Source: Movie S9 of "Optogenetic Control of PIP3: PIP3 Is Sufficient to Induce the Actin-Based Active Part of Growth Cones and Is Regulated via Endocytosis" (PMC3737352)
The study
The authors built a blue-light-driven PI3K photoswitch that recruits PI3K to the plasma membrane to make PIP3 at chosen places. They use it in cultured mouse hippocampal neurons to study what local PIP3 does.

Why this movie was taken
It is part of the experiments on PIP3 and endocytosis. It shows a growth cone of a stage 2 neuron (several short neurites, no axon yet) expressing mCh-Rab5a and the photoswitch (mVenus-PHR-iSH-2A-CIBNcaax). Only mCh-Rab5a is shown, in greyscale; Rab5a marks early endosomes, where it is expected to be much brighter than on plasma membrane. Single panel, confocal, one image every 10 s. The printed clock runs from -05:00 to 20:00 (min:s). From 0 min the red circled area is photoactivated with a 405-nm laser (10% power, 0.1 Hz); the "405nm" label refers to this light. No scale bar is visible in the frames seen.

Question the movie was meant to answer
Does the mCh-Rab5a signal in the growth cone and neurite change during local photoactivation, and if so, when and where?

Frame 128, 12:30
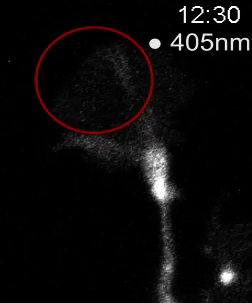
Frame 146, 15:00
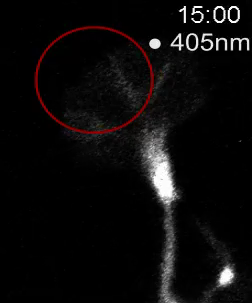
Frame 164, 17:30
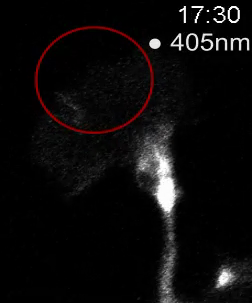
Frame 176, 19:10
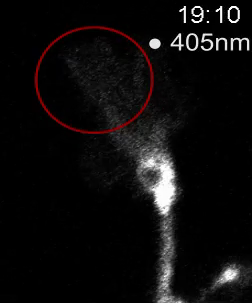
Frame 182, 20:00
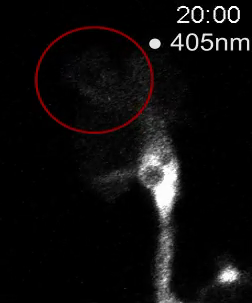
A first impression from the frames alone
A large round space ringed by Rab5a forms after a ridge of rear lamella sweeps onto the wrist. Seen: a ridge reaches the wrist about 16:20, dark gaps appear where it meets the wrist, and by 17:00 one is a round space about as wide as the shaft. It persists to 20:00, becoming more evenly ringed even as the rear lamella withdraws and respreads. Known: PI3K-rich ruffles can close into macropinosomes in other cells, and early macropinosomes can carry Rab5. Inference: this may be a macropinosome formed by ruffle closure at the wrist, a bulk uptake route not mentioned in the background. It lies outside the lit circle, so spread of PIP3 or activated switch would be needed for a direct link.

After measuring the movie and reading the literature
Folding membrane sheet leaves a round dark space
In one light-stimulated nerve growth cone, a membrane sheet swept back onto the base and left a round, dark, bubble-like space that lasted to the end of the film; one other neuron in the same study shows a similar space, but no test was made of whether either is a sealed gulp of outside fluid.

First, what is missing. To call this a macropinosome needs a fluid dye, a membrane marker in z, and a block of PI3K or macropinocytosis. None exists for these movies. The structure is seen; sealing, content and cause are untested.

The first reader's object is real, in one growth cone. A ridge of rear lamella reaches the wrist at 16:00-16:30 and dark gaps open along it. By 17:00 one place is a round dark space with a thin closed rim, which stays to 20:00 while the lamella withdraws and spreads again. It is about 15-18 pixels across, a little wider than the shaft at 8-13. A blind search for enclosed dark spots found nothing similar earlier except the gaps in the ridge and spots at the search border, but it also failed on the void in much of frames 162-175, so the middle stretch rests on the eye.

'Ringed by Rab5a' is undecided. The ring becomes more complete, but the inside brightens with it: outer rim/disc goes from 1.79 to 1.70. Against that, the rim rises about 5.4-fold, more than the neighbouring lobe (2.2-fold). The void also moves into thick, partly saturated cytoplasm, which could explain either.

One of five other movies shows a comparable event. In S7, with another construct, a light-triggered lamellar wave runs back to the soma. As its lamella folds in, a void becomes clear at frames 169-170, rounds up and lasts to the end; ring/centre was 0.83-0.98 before and about 3 at the end. Weaker dark patches lie nearby from frame 158, so the birth is gradual or begins as a gap. By the Fig. 6B bar it is roughly 2 micrometres, too small for a nucleus. S5 has a smaller short-lived PIP3-probe ring. S4, S6 and S8 showed none, coarsely sampled.

I put a macropinosome-like vacuole at about 60%. The main rival, an open pocket between folds (25%), is supported by an early interior as bright as the front lamella, and opposed by minutes of stable roundness. Whether light or PIP3 was needed cannot be told; both voids lie outside the lit circle.

The source paper already suggests macropinocytosis for bright AktPH vesicles in S5 and plots Rab5 only as a mean curve in Fig. 8F. Figs 4, 6, 8, 9, 10 were opened; none shows these voids. Retrieval at ridges and bulk uptake are known in Xenopus growth cones, and ruffle collision in macrophages. What remains is two examples of a large lasting void: a new case of a known kind.

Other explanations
1. Unsealed pocket or hole between lamella folds and wrist (about 25%). For: single plane; the dark gaps at frames 154-157 are plainly gaps in the sheet; early interior equals lamella level; pre-existing patches in S7. Against: stays round for 3 min while the adjoining lamella withdraws and respreads; the S7 void lasts about 70 frames (about 6 min on the clock) after its lamella has gone.
2. Swelling, light-damage vacuole or swollen Rab5 endosome unrelated to folding (about 12%). For: about 17 min of 405-nm dosing; Rab5 overexpression can enlarge endosomes (established knowledge); no no-light control of the same age. Against: outside the lit circle; begins where the ridge lands; in S7 no Rab5 construct is listed.
3. Excluded organelle or display effect (about 3%). Against: present in grey levels and moves with the cell. In S7 it is about 2 um by the Fig. 6B bar (rough estimate), too small for a nucleus and absent at that spot before frame 169.

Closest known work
Nearest opened: PMC3737352 (source; passages read): same cells and light, already proposes macropinocytosis where lamellipodia vanish. Left as new: a large dark void that lasts minutes, in the Rab5a movie and in S7, both outside the lit circle.
PMC3337222 (opened, passages): Xenopus spinal growth cones retrieve membrane at dorsal ridges, lamellipodial margins and self-contact, plus bulk macroendocytosis. Same kind of place; ridge events there give small dye-labelled vesicles, other species, no light-driven PI3K, no Rab5. Its reference list includes growth cone macropinocytosis papers (Kolpak 2009; Kabayama), not opened.
PMC8355319 (opened, passages): macropinosomes form mostly by collision of PI3K-rich ruffles and need PI3K to seal; macrophages.
PMC8203412 (abstract only): light-driven PA-Rac1 gives macropinocytic cups in macrophages; completion after light stops.
PMC2726762 (abstract only): macropinosomes in RAW264 cells recruit Rab5 and Rab21.

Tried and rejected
Free template tracking lost the void in frames 156-160, 163-164, 166-167 and a first blob detector locked onto wrist or lobe until about frame 167, so hand-set centres were used. 'The ring brightens by Rab5 recruitment' was tested by rim/disc, which shows no trend, but rim against neighbouring lobe points the other way, so it is left open. The S7 void as nucleus was rejected by size and late onset. The blind scan of S7 mostly locked onto a fixed gap between neurites; a fixed-spot measure was used. No no-light control of matching age was available.

